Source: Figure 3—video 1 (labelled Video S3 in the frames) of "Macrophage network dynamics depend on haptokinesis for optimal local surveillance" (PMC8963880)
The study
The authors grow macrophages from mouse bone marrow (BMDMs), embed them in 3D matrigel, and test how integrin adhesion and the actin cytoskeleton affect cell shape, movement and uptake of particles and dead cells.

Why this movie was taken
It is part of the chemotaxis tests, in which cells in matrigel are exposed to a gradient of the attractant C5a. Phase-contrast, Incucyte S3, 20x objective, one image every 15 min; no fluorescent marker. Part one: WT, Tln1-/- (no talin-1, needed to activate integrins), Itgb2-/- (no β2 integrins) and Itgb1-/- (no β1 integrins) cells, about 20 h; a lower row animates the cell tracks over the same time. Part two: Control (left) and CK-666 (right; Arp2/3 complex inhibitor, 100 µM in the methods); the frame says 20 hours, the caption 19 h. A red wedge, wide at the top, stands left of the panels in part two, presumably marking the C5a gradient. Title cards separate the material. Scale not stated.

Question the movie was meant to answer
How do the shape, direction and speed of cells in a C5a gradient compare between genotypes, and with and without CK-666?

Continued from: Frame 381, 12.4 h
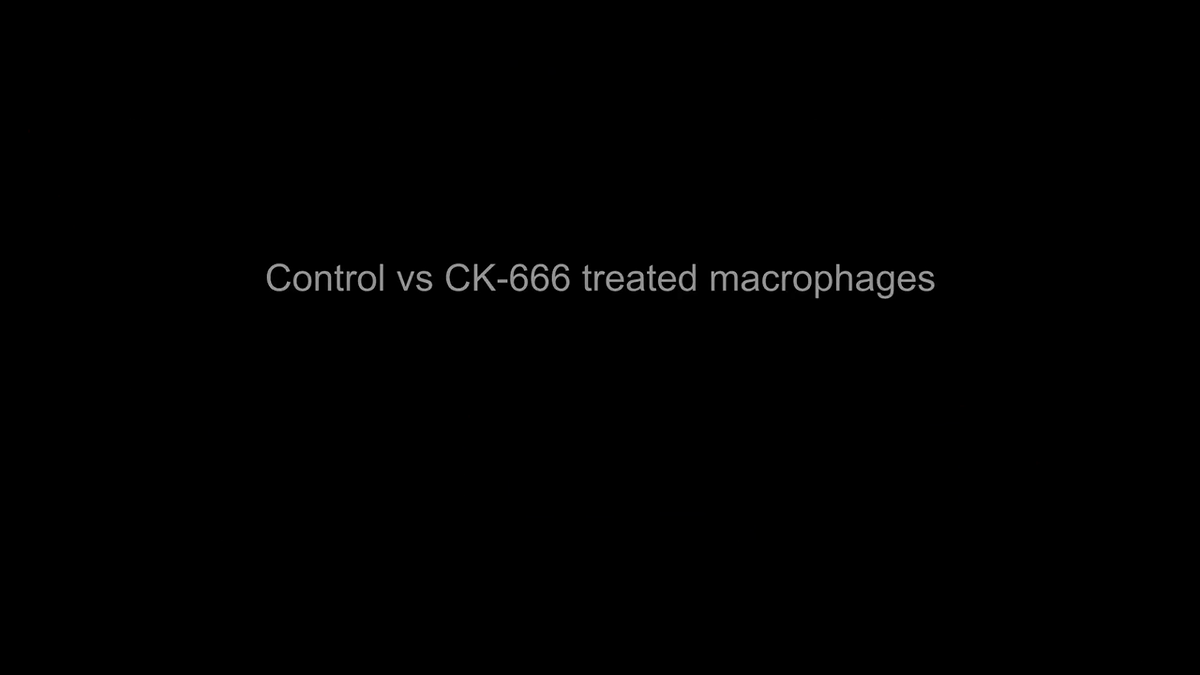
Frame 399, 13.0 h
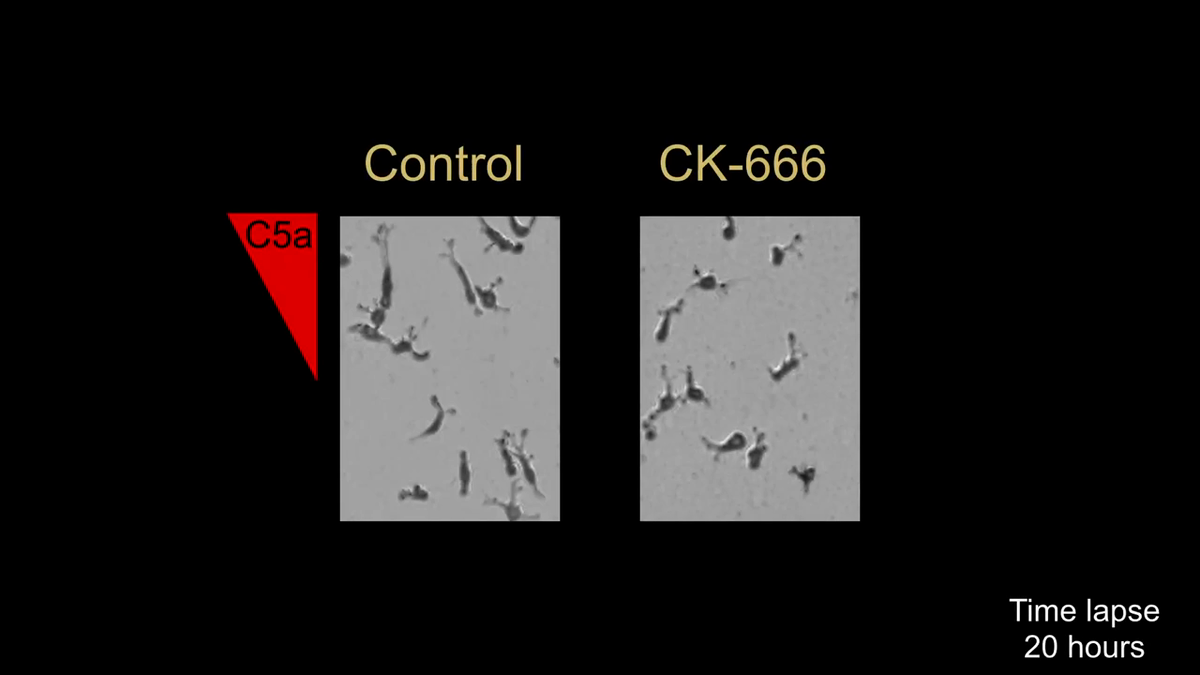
The macrophages come into view at the start of their own clock, and CK-666 cells have neither rounded up nor lost their protrusions. Control cells are mostly elongated, and several lie along the gradient with forked or multiple arms toward high C5a. Treated cells tend to have a shorter, more compact body with a few short arms, many also pointing up-gradient; one sends very thin processes sideways.

These arms could be built by formins or Ena/VASP if the inhibitor is acting fully, but Arp2/3 containing ArpC1B, which CK-666 spares (PMC11316031), could be making ordinary branched fronts. The movie also does not say how long the drug has been present, so some arms could predate it. The two fields hold only about a dozen cells each, making the difference in length tentative.

No cell has moved as the panels brightened, so direction and speed are still untested. Arms that turn over, rather than merely persist, would show whether treated cells still build protrusions.

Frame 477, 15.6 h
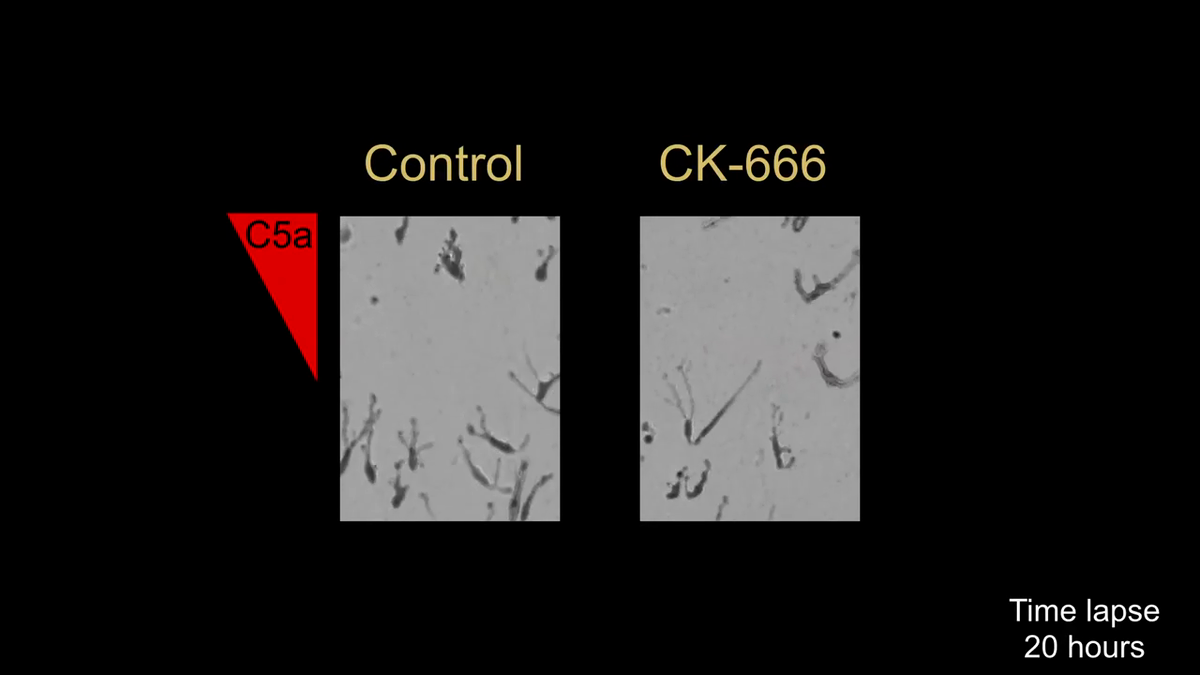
Macrophages treated with CK-666 are migrating toward C5a much as controls do, so the drug spares both gradient sensing and propulsion. The early stillness was a held first image. Once the recording runs, for about 7 h of the cells' own time, the original cells clear up-gradient in both conditions and newcomers enter from the low-C5a side with arms leading. Bodies followed through the interval drift up-gradient at similar average rates, within the wide scatter of these small fields. One rounded pair near the edge stays put, perhaps dead.

Treated cells are also rebuilding protrusions, so these are not merely leftovers from before treatment. They now extend long, slender arms, several in U or curved forms, and some passed through ragged shapes with many fine, parallel processes; the largest V is two neighbouring cells diverging from one spot. The compactness I noted at the start was therefore temporary. Controls also fork and lengthen, and one is ragged near the high-C5a end, so the difference is one of degree.

Unbranched filaments could support the treated arms, but so could Arp2/3 that the drug does not reach, since CK-666 fails to block branching by ArpC1B complexes (PMC11316031).

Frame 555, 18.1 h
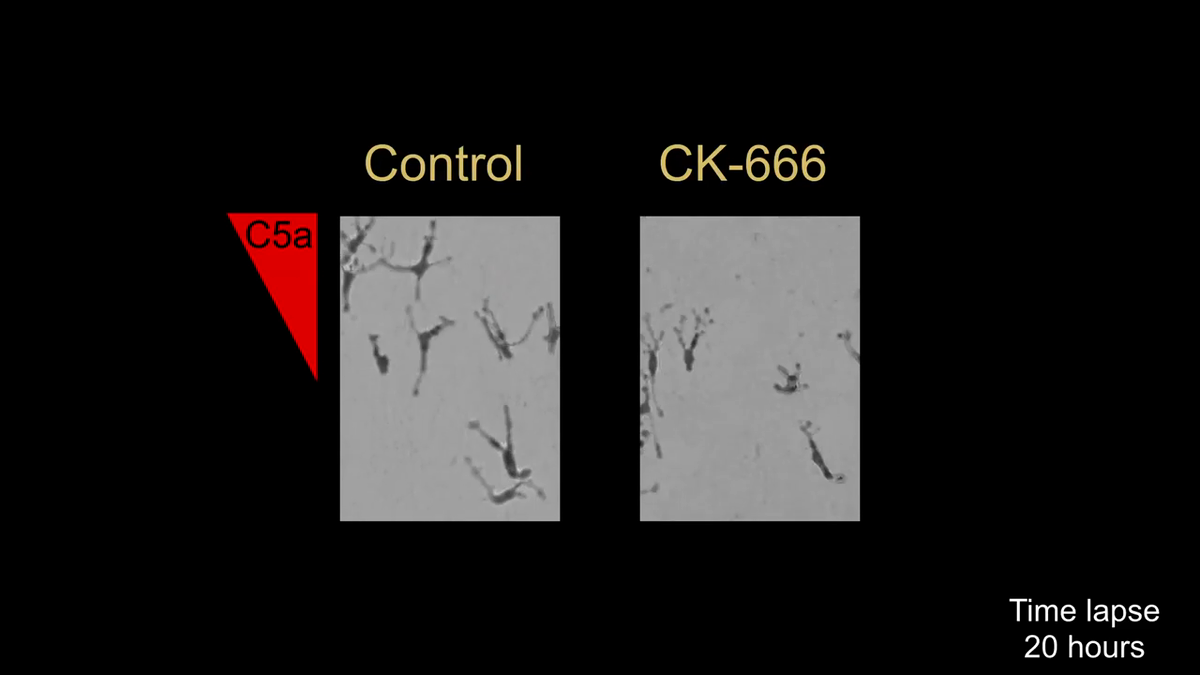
Macrophages keep streaming toward C5a in both conditions, so CK-666 has not caused a delayed stall. In each field cells clear up-gradient while others take their place from the low-C5a side, and bodies followed over these roughly 10 h rise at similar average rates, the treated ones about a tenth slower with overlapping uncertainty. Treated cells are fewer by the end, which could reflect slower supply, lower starting density or chance in a small field.

Controls repeatedly form Y or U shapes, with two or more arms toward C5a, the body behind and sometimes a thin tail. These are probably competing fronts that share the same signal until one retracts. Treated cells do this too, passing through forks, wide curves lying across the gradient and, now, compact cells with fans of fine arms ending in small knobs. The drug therefore blocks neither making nor withdrawing arms, whether because unbranched filaments and myosin contraction suffice or because enough Arp2/3 stays active. Since treated arm length changes so much, neither early compactness nor later slenderness is a stable drug effect. The rounded pair stayed put through most of the interval, consistent with death.

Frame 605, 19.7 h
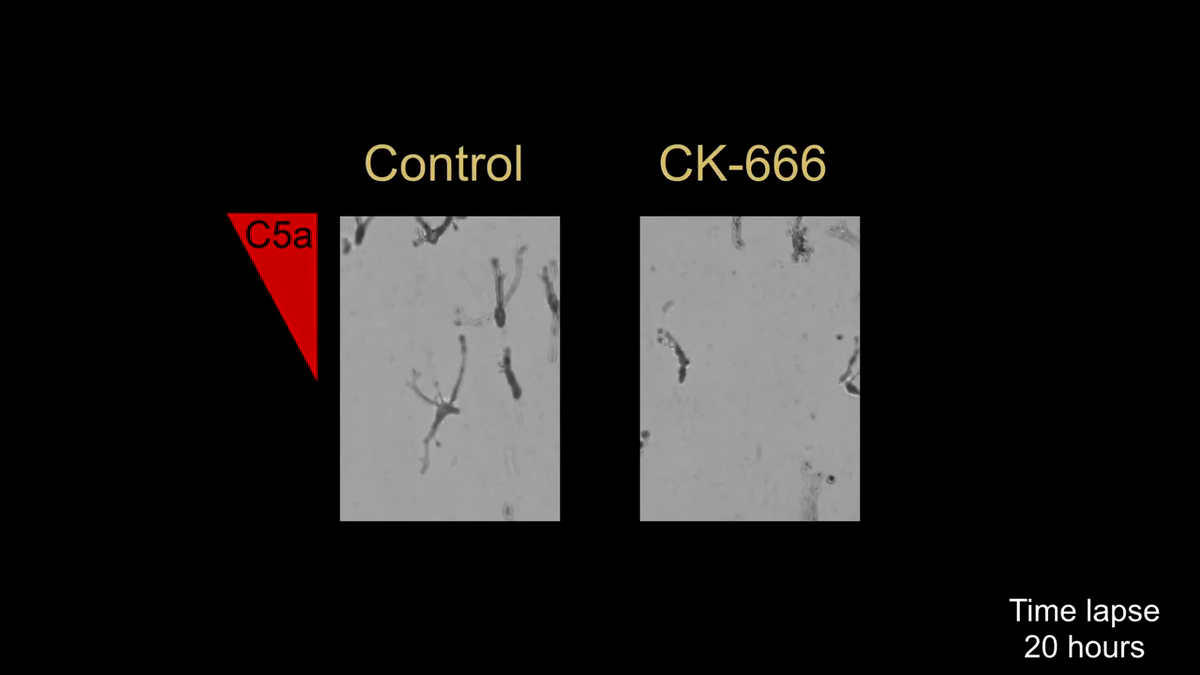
Macrophages keep climbing toward C5a to the end in both conditions, and CK-666 spares the rear as well as the front. The compact treated cell with a fan of arms advances across nearly half the field, lengthening and then becoming ragged and many-knobbed without stopping, so even that irregular front is productive. The forked treated cell beside it moves up-gradient with a long tail whose tip stays in place, then loses the tail and shortens at the edge of view, probably by myosin-driven contraction. Controls advance by the same cycle, with V- and Y-shaped fronts pulling a body behind, but one rises and then holds its body almost still for about 1.5 h with five or six arms splayed, mostly up-gradient, as if no front had yet won.

The final stillness is only the last image being held. Gradient sensing, protrusion and retraction thus persist under CK-666. Average rates in these last hours rest on few cells and scatter too widely to rank the conditions, so a modest slowing could be missed. Nothing here shows how much Arp2/3 activity was lost, so the movie cannot say whether unbranched actin does the work.

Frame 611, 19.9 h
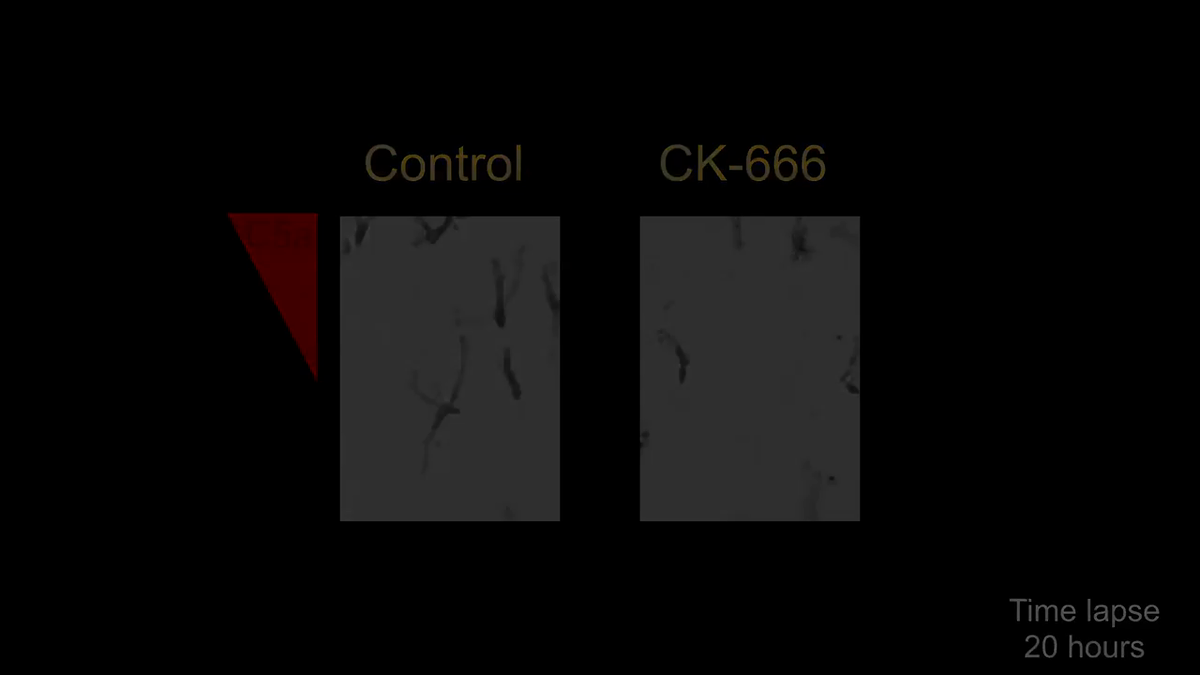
The macrophages did not move or change shape in this interval: every arm and body keeps its place in both conditions while the last image fades out, so this stillness is not arrest.

In this end state, controls hold long, smooth arms, including one cell with several arms toward C5a and a trailing tail. The treated cells still in view look shorter and more knobbed, but with so few cells and such changeable shapes, this is only a hint of a drug effect on the front.

Across both parts, macrophages kept climbing toward C5a without talin-1, β1 or β2 integrins, and under CK-666. The genetic result is the firmer one: heading and propulsion tolerate loss of specific adhesion, probably because contractile actin flow grips the gel by friction or by wedging. The drug result is weaker, because CK-666 spares branching by ArpC1B complexes and left bone marrow-derived macrophages unaffected at this dose in other work (PMC11316031). Adhesion and Arp2/3 were also not disabled together here, so one may still compensate for the other.

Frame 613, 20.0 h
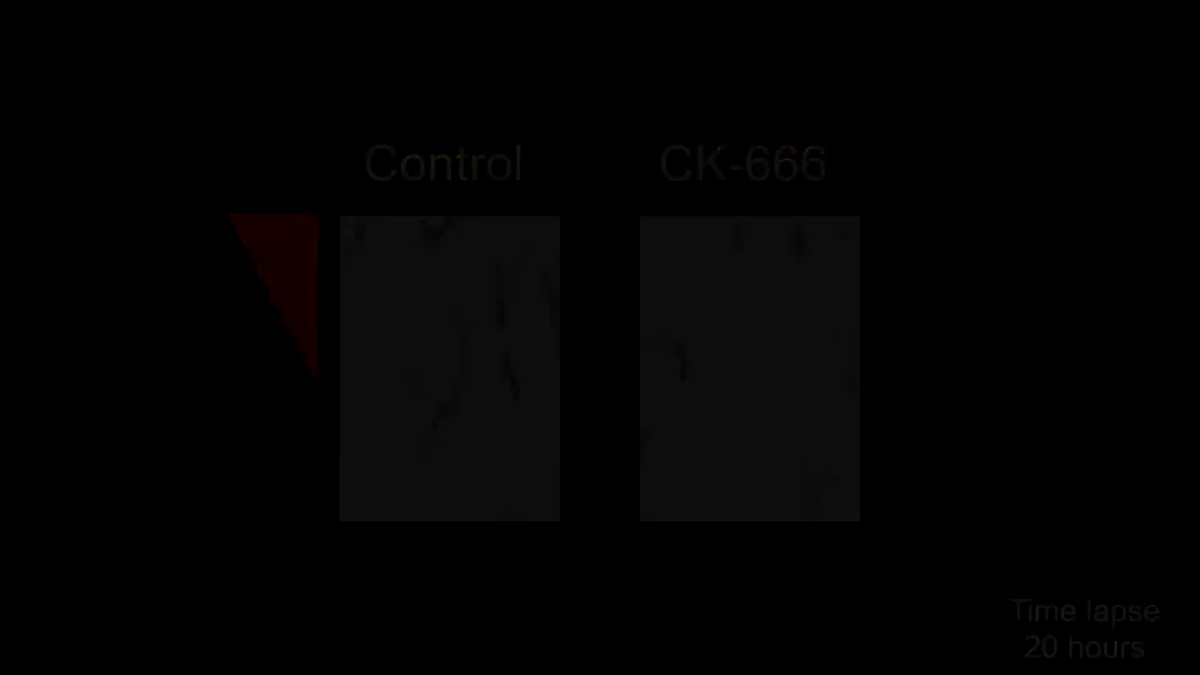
The macrophages did nothing new here: in both conditions the same bodies hold the same places as the last image fades almost to black. The thin arms of the control cells and the ragged front of the treated cell drop out before the thicker bodies only because they have less contrast, so this is not retraction.

The movie therefore ends with cells still spread along the route to C5a and no sign of arrest under CK-666. What it leaves open is the machinery underneath. No actin or myosin marker shows which filaments fill the arms or where contraction acts, so both unbranched and residual branched actin remain possible drives. Deleting an Arp2/3 subunit, or using CK-869, which does reach the ArpC1B complexes that CK-666 misses (PMC11316031), would test this more cleanly, especially in Tln1-/- cells; inhibiting formins or myosin II would ask what else supplies the force.

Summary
Macrophages climb C5a by polarising arms toward the source, moving the body after them and retracting the rear; that actomyosin supplies the force is inferred from other work. Label times include title cards and held images; each part covers about 20 h of cell time.

At 2.8 h, WT and Itgb2-/- cells were elongated or branched, while most Tln1-/- and Itgb1-/- cells were round. Within the first hour of their own clock many round cells grew arms and left, and by 5.5 h (about 7 h of cell time) all genotypes were moving up-gradient. Near the high-C5a end, knockout cells rounded up, waited for hours, then most re-polarised and moved on (5.5-8.0 h). By 8.0 h (about 16.5 h of cell time) the longest WT and Tln1-/- tracks reached about 570 µm, and the other knockouts' just over 500 µm. By 8.9 h one WT cell had withdrawn two processes and followed a third toward C5a, and a Tln1-/- cell had become as long as the longest WT cells.

In part two, control and CK-666 cells streamed up-gradient (15.6-19.7 h) while extending and withdrawing arms. Grip without specific adhesions is a probable explanation for part one; part two cannot tell unbranched actin from Arp2/3 that escaped the drug. Stillness after each fade-in and near 9.9 and 19.9 h was only held images.

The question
The movie answers partly. Direction is clear for genotypes: tracks at 5.5 and 8.0 h head mainly toward C5a in all four. Shape differs most at the start; later, WT cells are often longest and Tln1-/- cells often compact, but knockouts can elongate and branch as much (2.8, 5.5, 8.9 h). Speed is not reduced in the leading knockout cells: their tracks passed 200 µm after about 3-3.5 h, against nearly 5 h for WT. Final reach is a poor measure, since tracks stop growing when cells leave the field. CK-666 cells keep heading and advancing, with changeable, sometimes slender or knobbed arms (15.6-19.7 h). Over the whole run their bodies rose on average about 85% as fast as controls, with overlapping uncertainty in small fields. CK-666 does not block branching by ArpC1B complexes and left bone marrow-derived macrophages unaffected at 100 µM elsewhere (PMC11316031), so this does not show that Arp2/3 is dispensable.

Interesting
1. Knockout cells round up near high C5a for about 3-6 h, then most re-polarise and leave (5.5-8.0 h). The pause is visible; its cause is a guess. Receptors may saturate until C5a is depleted, since these macrophages can take it up and sharpen gradients (PMC13061319). Test with fluorescent C5a, lower doses and a C5aR1 internalisation reporter.

2. Tln1-/- tracks fan out less than WT at 5.5 and 8.0 h. Adhesions may let cells stray or hold sideways arms, so losing them could straighten paths. Confidence is low, with 25 tracks and one field per genotype. Test by measuring directness across replicates, with talin re-expression and varied matrix ligand density.

3. CK-666 cells sometimes carry ragged fronts of fine, knobbed arms yet keep advancing (18.1-19.7 h). These may be bundled filaments replacing branched networks, or ordinary variation, because one control was ragged too (15.6 h). Test with inactive CK-689, CK-869, Arpc2 knockout, formin inhibition and actin imaging, including in Tln1-/- cells to expose compensation.

